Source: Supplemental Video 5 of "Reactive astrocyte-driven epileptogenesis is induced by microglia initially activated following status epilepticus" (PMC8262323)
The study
The authors induce status epilepticus (a prolonged seizure) in mice with pilocarpine and test what microglia and astrocytes do in the weeks that follow, using staining, calcium imaging in brain slices and seizure tests.

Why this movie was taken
It is a drug test on astrocytes in an acute hippocampal slice (CA1 stratum radiatum), about 4 weeks after status epilepticus. The mouse is Glast-CreERT2 flx-GCaMP3: astrocytes express the calcium sensor GCaMP3 (grey, brighter when calcium rises). Two-photon imaging, 920 nm. Left panel: before the drug (preTTX); right panel: after it (post TTX). TTX (tetrodotoxin, 1 µM) blocks voltage-gated sodium channels and so neuronal firing. By the methods, the drug was applied for 10 min, then activity was recorded for 10 min. No clock is printed; the frame interval is not stated. Scale bar 20 µm.

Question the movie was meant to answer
How do calcium signals in these astrocytes compare before and after neuronal firing is blocked?

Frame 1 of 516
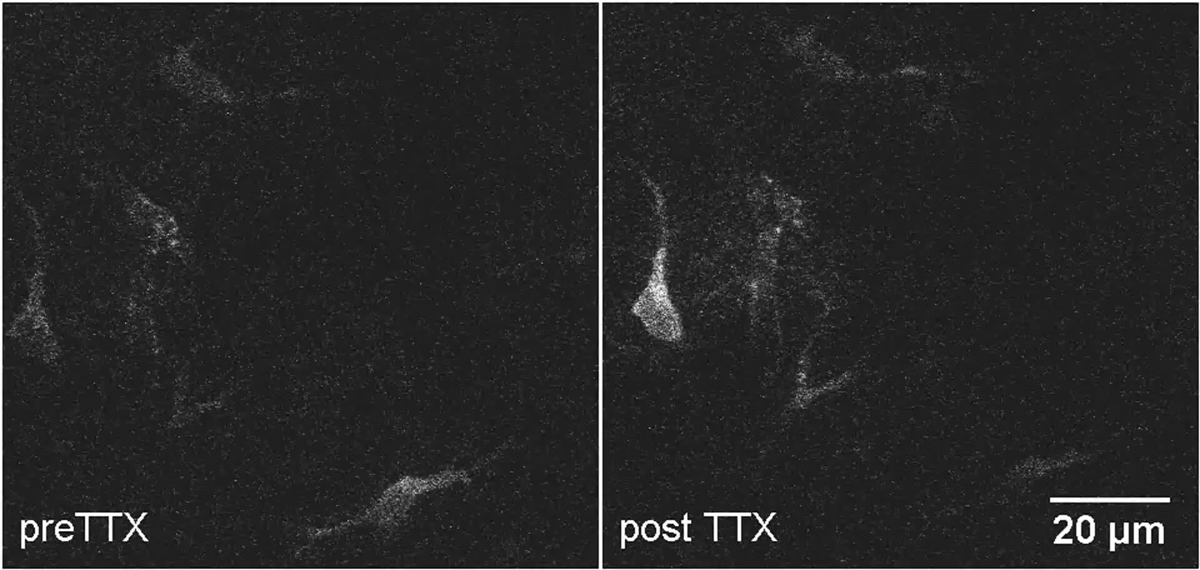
These are astrocytes of CA1 stratum radiatum, glia whose fine branches wrap the synapses on pyramidal cell dendrites. They do not fire action potentials. In other work, their calcium rises when transmitters such as glutamate or ATP act on Gq-coupled receptors and IP3 releases calcium from the endoplasmic reticulum, or when calcium enters across the plasma membrane. About four weeks after status epilepticus, these cells may be reactive and the neurons around them hyperexcitable, so their signals could be driven by firing or arise within the glia. TTX separates these: signals needing action potentials should fade, while those from intrinsic release, spontaneous vesicle release or other glia should persist.

At this moment most of the astrocytes sit near resting calcium, where GCaMP3 is dim and their arbors barely show. Before TTX, the soma and main processes of the lowest cell are moderately bright. After TTX, that cell is faint, whereas the soma and thick process of the cell at the left edge are bright, probably with raised calcium, and the central cell shows a faint haze of fine branches. So at least one astrocyte may hold high calcium without neuronal firing, but a single frame cannot separate a transient from a steady level or a small focus shift between recordings.

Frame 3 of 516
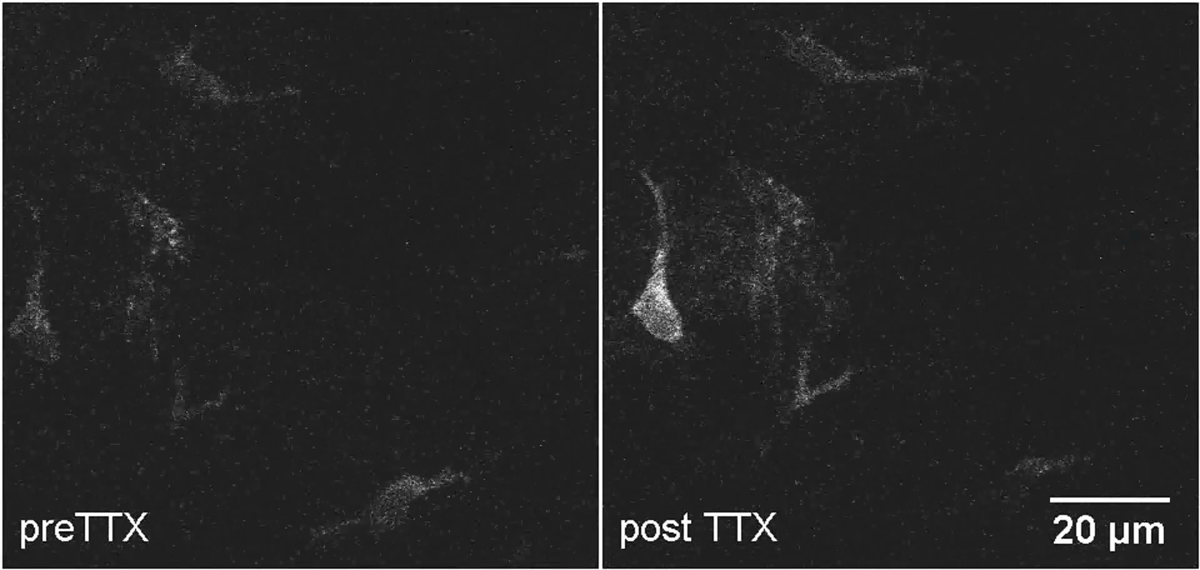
The lowest astrocyte before TTX is probably clearing calcium at the end of a rise that began before the movie. Its soma and main processes dim over successive frames, and its thin distal process almost drops out, while its neighbours in the same recording hold nearly steady. That makes a cell-specific decline more likely than a general loss of signal, although the overall noise also falls after the first frame and may exaggerate it. Such a decline would fit calcium being pumped back into the endoplasmic reticulum and out across the plasma membrane, but what triggered the rise is unseen.

After TTX, the astrocyte at the left edge stays bright in soma and process, with no clear decay. Over so short a span, this could be a sustained calcium elevation, or a high baseline from resting calcium, sensor level or focal plane, so it is not yet evidence of firing-independent signalling. The fine-branch haze of the central cell changes only within flicker.

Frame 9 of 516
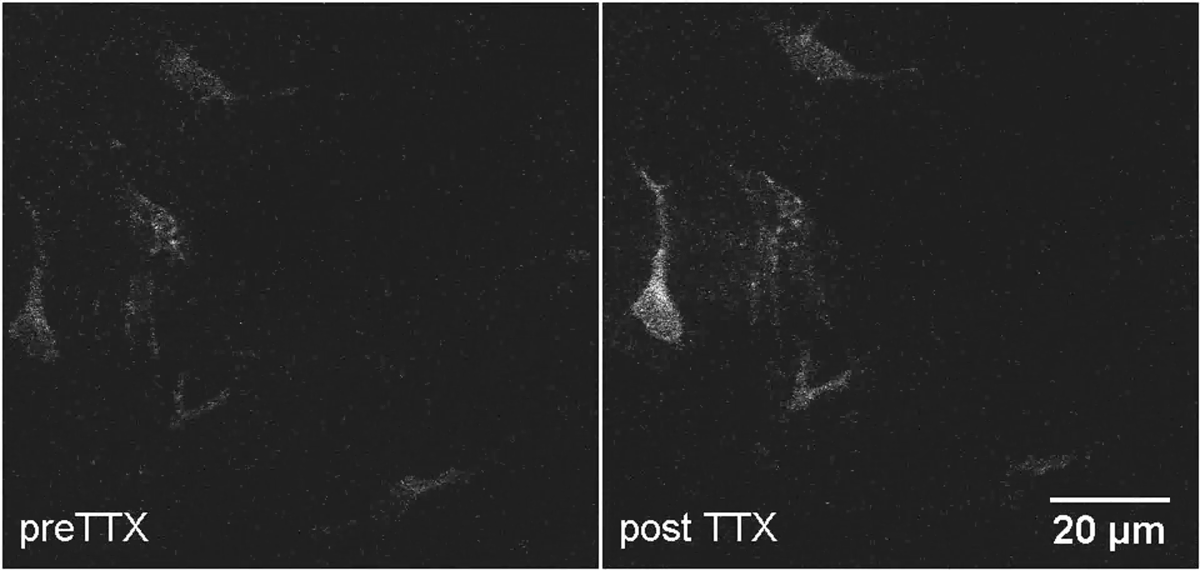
After TTX, the top astrocyte begins a calcium rise in its soma just as its long process loses one, so a signal can move through this cell without neuronal firing, if the block is complete. The process starts bright and drops by more than half, while the soma climbs by about 60% and is still rising at the last frame. No other soma brightens with it, which argues against a focus shift across the field. A branch signal may have recruited IP3-driven store release in the soma, although this order alone does not prove spread.

Other cells in the same recording are high or falling. The V-shaped cell brightens slightly and briefly, the left-edge soma falls by nearly a fifth, and the fine-branch haze around the central astrocyte thins while its brighter branches persist. Several neighbours may therefore be coming down from calcium rises that began before the recording.

Before TTX, the lowest astrocyte finishes its decline. Its broad soma and processes dim within a few frames and then level off rather than continuing to sink, which fits calcium clearance to a resting level better than slow focal drift.

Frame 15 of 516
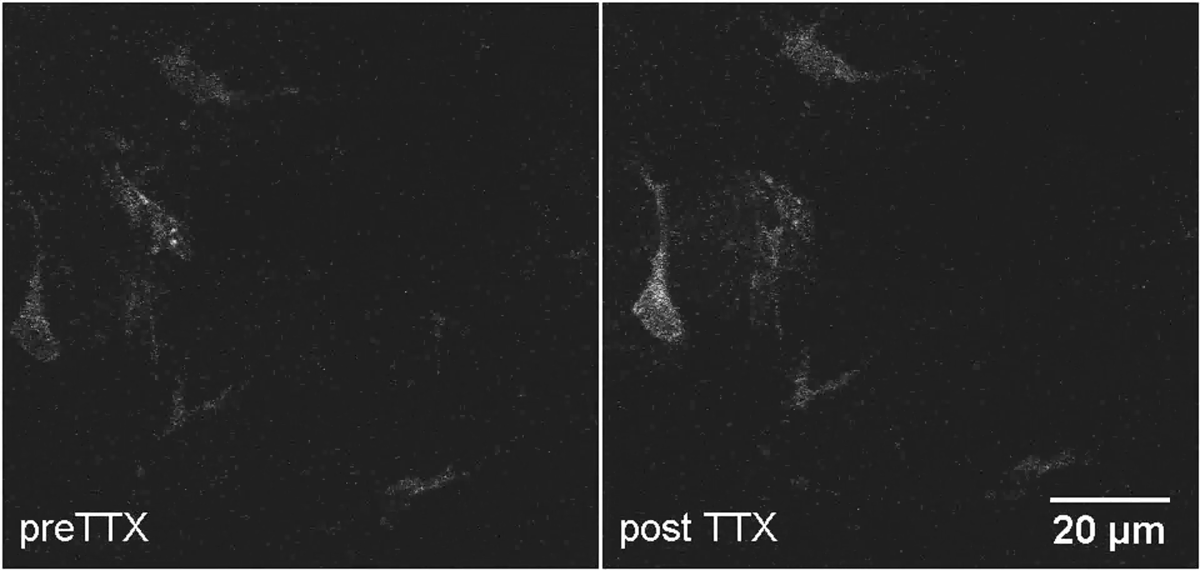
Before TTX, the central astrocyte starts a local calcium rise. Its upper part, compact and dim at first, brightens over the last few frames and fills in toward the upper left, with a few brighter spots, while its lower branches and most neighbouring cells change little. That restriction to one part of one cell would fit local release from the endoplasmic reticulum or calcium entry. The shape changes along with the brightness, so a small focus shift could contribute; a continued climb or spread would favour calcium. Nothing here shows whether neuronal firing triggers it.

After TTX, the astrocytes move in different directions. The soma of the top cell keeps climbing, to nearly twice its starting level, while the left-edge soma loses about a quarter of its brightness and the V-shaped cell over 40%. The haze of fine branches beside the central cell also continues to fade. Bleaching or drift would hardly raise one soma while emptying its neighbours at such different speeds, so the falling cells are probably clearing calcium from earlier rises, and the top cell is signalling without neuronal firing if the block is complete.

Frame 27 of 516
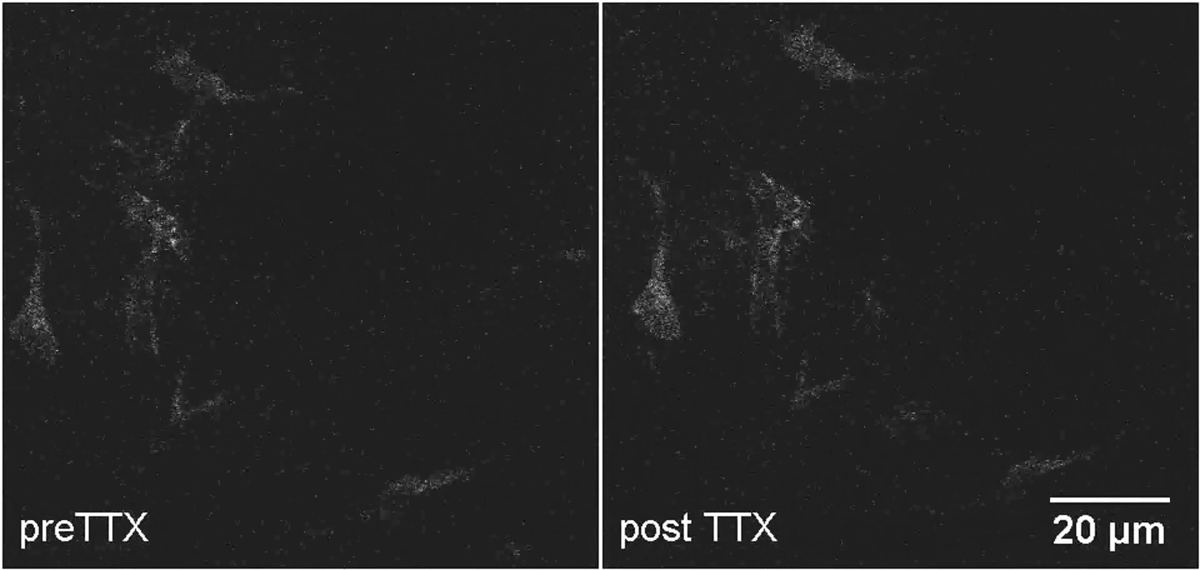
After TTX, the top astrocyte completes a somatic calcium transient, the first full rise and fall seen here without neuronal firing. Its soma peaks at a little over twice its resting brightness and then drops steeply, nearly to baseline by the current frame. The left-edge cell falls on its own slower course, losing over 40% of its brightness across the interval, and the V-shaped cell settles to a low, steady level. Separate time courses in neighbouring cells fit calcium clearance better than bleaching or drift.

Fine processes may also produce local rises. Two faint, feathery patches appear in previously dark tissue to the right of the central astrocyte and its V-shaped neighbour, one first and the second soon after. Such soma-independent signals would fit calcium entry or local store release in thin branches, but they are weak and need to recur.

Before TTX, the central cell's upper-left rise climbs a little further, then recedes, so it was a brief local transient. As it fades, a thin process between the top and central cells lights up, weakens and returns. A faint patch far from the main somata also fades away.

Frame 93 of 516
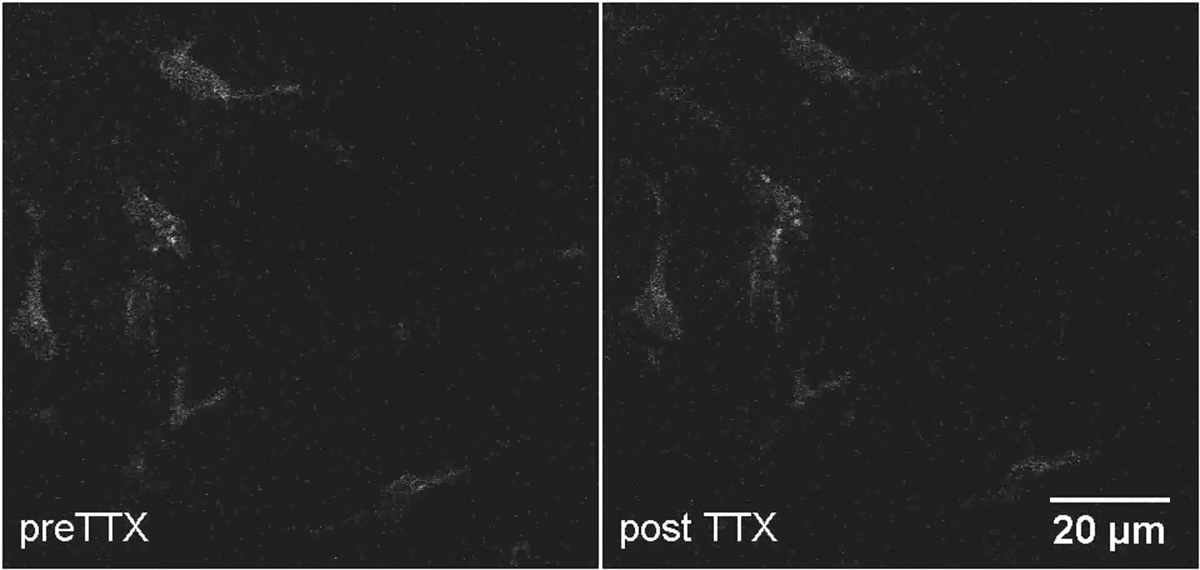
After TTX, the left-edge astrocyte finishes clearing calcium: its soma and thick process fall to about a fifth of their starting brightness early in the interval, then stay flat. A decline that stops at a stable floor fits calcium removal by store and membrane pumps, whereas bleaching would continue and a focus shift would change neighbours too.

The astrocytes probably still produce brief, local rises in their fine processes, so neuronal firing seems not to be required for them. The two feathery patches right of the central cells fade early. A diffuse patch then appears below and left of the V-shaped cell and disappears, and a thin oblique branch emerges between the top and left-edge cells. Their scattered sites and short lives, with no matching rise in the main somata, fit local store release or calcium entry, though each is faint.

Before TTX, the thin process between the top and central cells goes dark. Midway, the central astrocyte's upper-left part brightens again for several frames, at the site that lit earlier, which suggests a favoured signalling region. Late on, the top astrocyte brightens in soma and process together, possibly a wider rise within one cell.

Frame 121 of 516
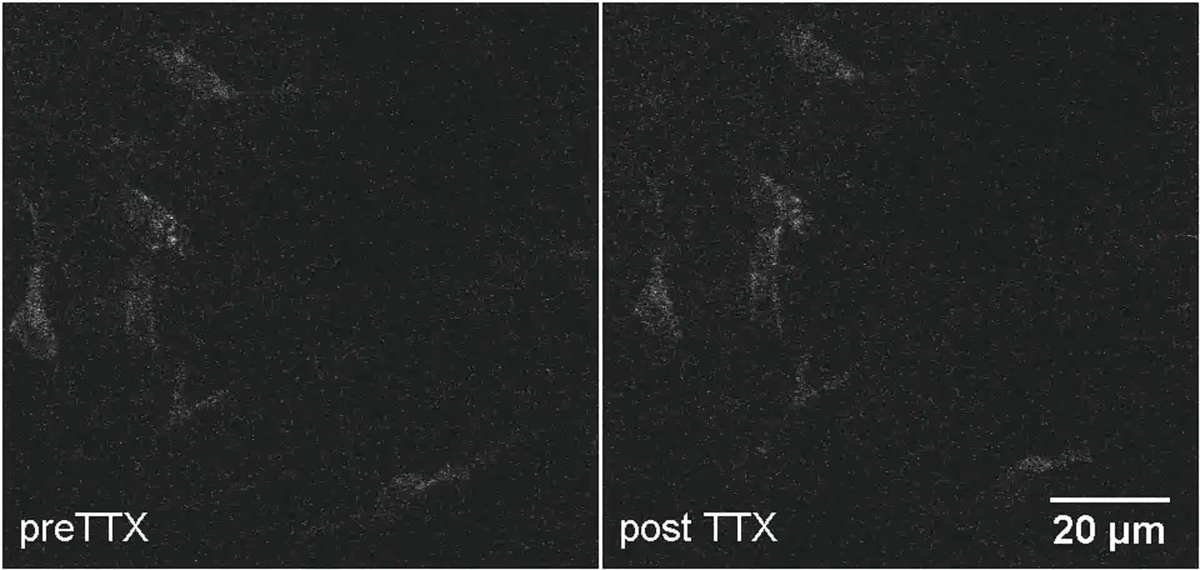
Before TTX, the top astrocyte completes a whole-cell calcium transient, the largest event so far in this condition. Soma and process climb together to about three times resting brightness; the process peaks a frame or two ahead and fades first, while the soma stays bright a little longer before returning to baseline. A rise through soma and process would fit IP3-driven store release, with pumps then clearing the calcium, probably faster in the thin process with its high surface-to-volume ratio. The V-shaped cell brightens modestly near the same peak, and a separate feathery patch far to the right lights up, extends downward and vanishes. The left-edge and lowest somata hold steady, so drift is unlikely; a shared trigger for the near-coincident events is possible but not shown.

After TTX, the same top astrocyte also produces a somatic rise, but a small one, about half again above baseline, which returns to rest. Around its peak a thin process between the top and central cells faintly appears, then is mostly lost. The oblique branch between the top and left-edge cells disappears. Signals of several sizes therefore occur without neuronal firing if the block is complete.

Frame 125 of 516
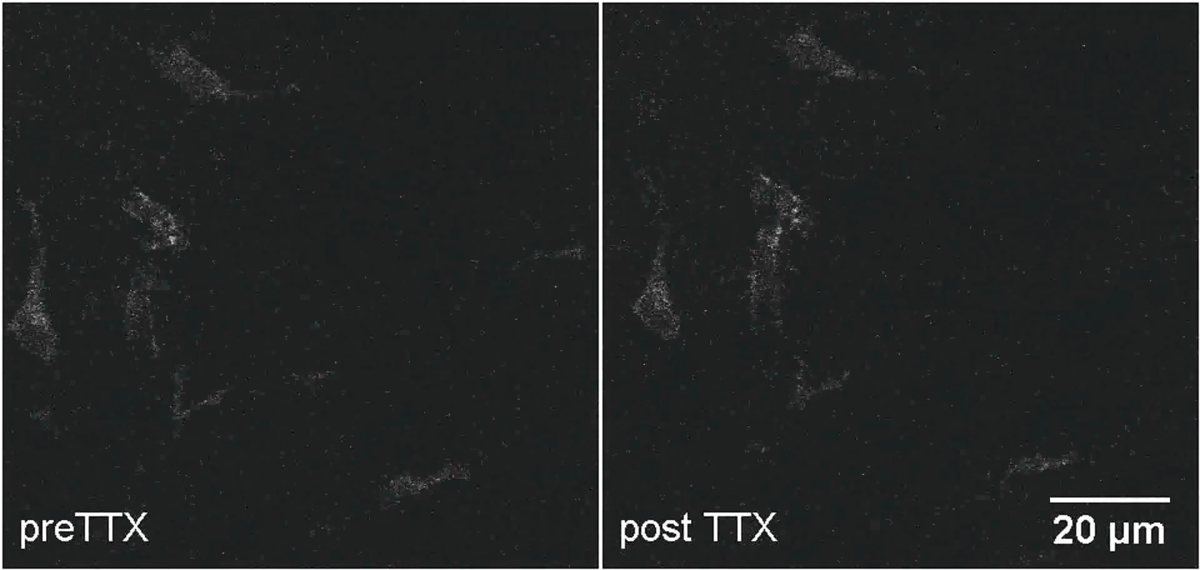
The astrocytes stay near their resting calcium in both conditions. No soma brightens or dims beyond flicker, and the larger cells keep their shapes. Before TTX, the top astrocyte remains at baseline after its transient, with no second rise. That fits a discrete event followed by a quiet period, but the interval is too short to show refractoriness.

The only candidate signals are in thin processes. Before TTX, a fine process at the far right becomes a little more distinct by the end, while a small patch right of the V-shaped cell comes and goes. After TTX, a faint patch between the top and left-edge cells is visible again, near where one disappeared earlier. If it strengthens, it could be a recurring firing-independent microdomain. For now, none of these is a secure calcium event, partly because background noise falls sharply after the first frame and makes faint branches easier to see. The comparison across TTX is unchanged.

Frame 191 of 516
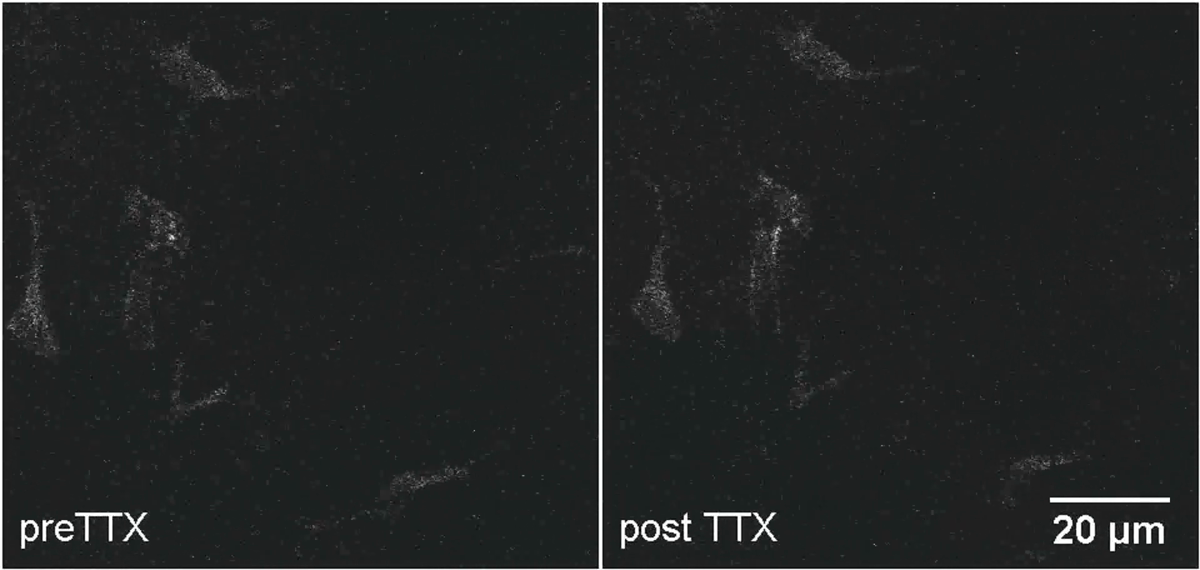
After TTX, the left-edge astrocyte sends a calcium rise inward along one process, so substantial signals can arise without neuronal firing, assuming the block is complete. Its far process and the fine branches around it brighten first, while the stretch nearer the soma is still dim. The near stretch follows about seven frames later and the soma then brightens only slightly, before the far branches fade. This inward order in one cell argues against drift and would fit a branch signal recruiting IP3-dependent store release along the process. Spontaneous vesicle release, glial ATP or intrinsic release could each start it.

As that event wanes, the top astrocyte repeats the order on a small scale: its long process lights up first and its soma then rises by about a third. A process at the far right flares over nearly the same frames. Later, the central astrocyte's upper-left branches light up as a separate patch appears between the two cells; both are gone by the end. Spread between neighbours is possible, but independent events fit too.

Before TTX, the larger cells stay near baseline, with only faint changes in thin processes. Sizeable events thus do not appear to need firing.

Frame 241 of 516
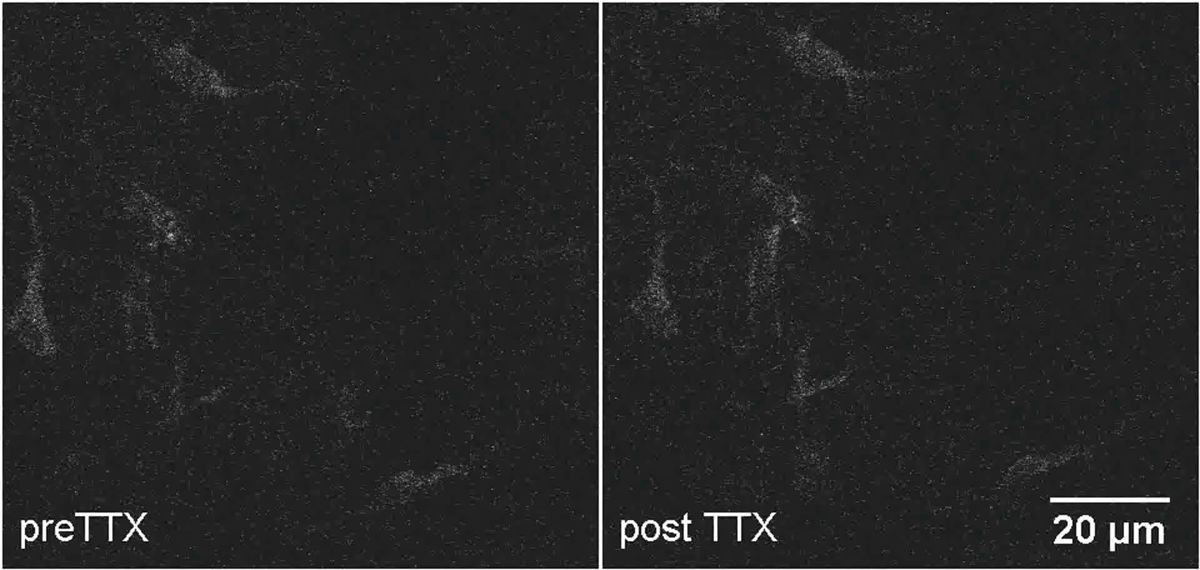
After TTX, the top astrocyte fires its largest whole-cell calcium transient, greater and longer than its own before TTX, so large events in this cell do not need neuronal firing if the block is complete. Its soma reaches about four and a half times resting brightness, against about three times before TTX, and stays above half-maximum for some 16 frames instead of 11. A fine branch above and to one side of the soma lights up a few frames earlier; the soma and its short branches then surge, with the long process following, and all fade more slowly to near rest. The other main somata hold nearly steady, which argues against drift. IP3-driven store release followed by pumping fits this time course, perhaps started in that branch; its trigger could be intrinsic, glial or spontaneous vesicle release.

Fine processes also stay active after TTX. Small patches right of the central cell, and between it and the left-edge cell, appear, vanish and reappear at similar sites, suggesting recurring microdomains.

Before TTX, somata stay quiet, but a patch above the lowest cell's distal process lights briefly, then its opposite process does, and late on a second patch appears above its soma. One event per condition cannot show that TTX enlarges them.

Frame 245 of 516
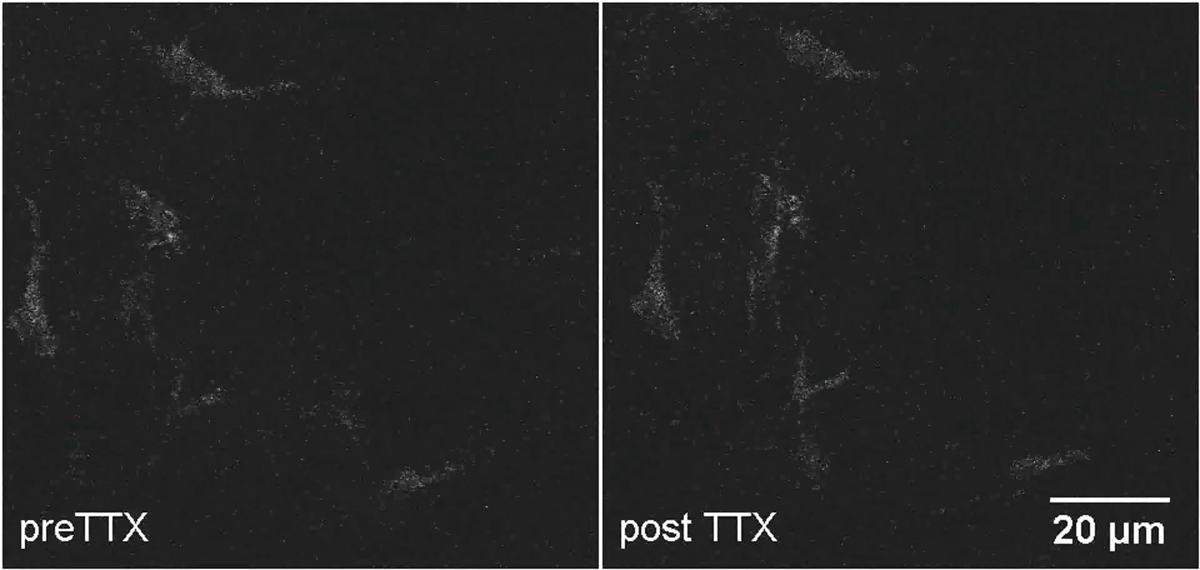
The astrocytes stay close to resting calcium in both conditions, with no new event beyond flicker. After TTX, the top astrocyte holds at baseline without a second rise, so its recent transient ended as a discrete event, as its earlier one did before TTX. Calcium there has probably been pumped back into stores or out of the cell, but a few quiet frames cannot show whether the cell is refractory.

Fine processes give no secure signal either. After TTX, the central cell's branches and the left-edge cell's thin far process break up and refill from frame to frame without a consistent direction, and a faint patch below the V-shaped cell persists unevenly. Before TTX, the patch above the lowest cell remains, perhaps slightly weaker at the end. A drop in background noise after the first frame also alters how sharp these branches look. The comparison across TTX is unchanged.

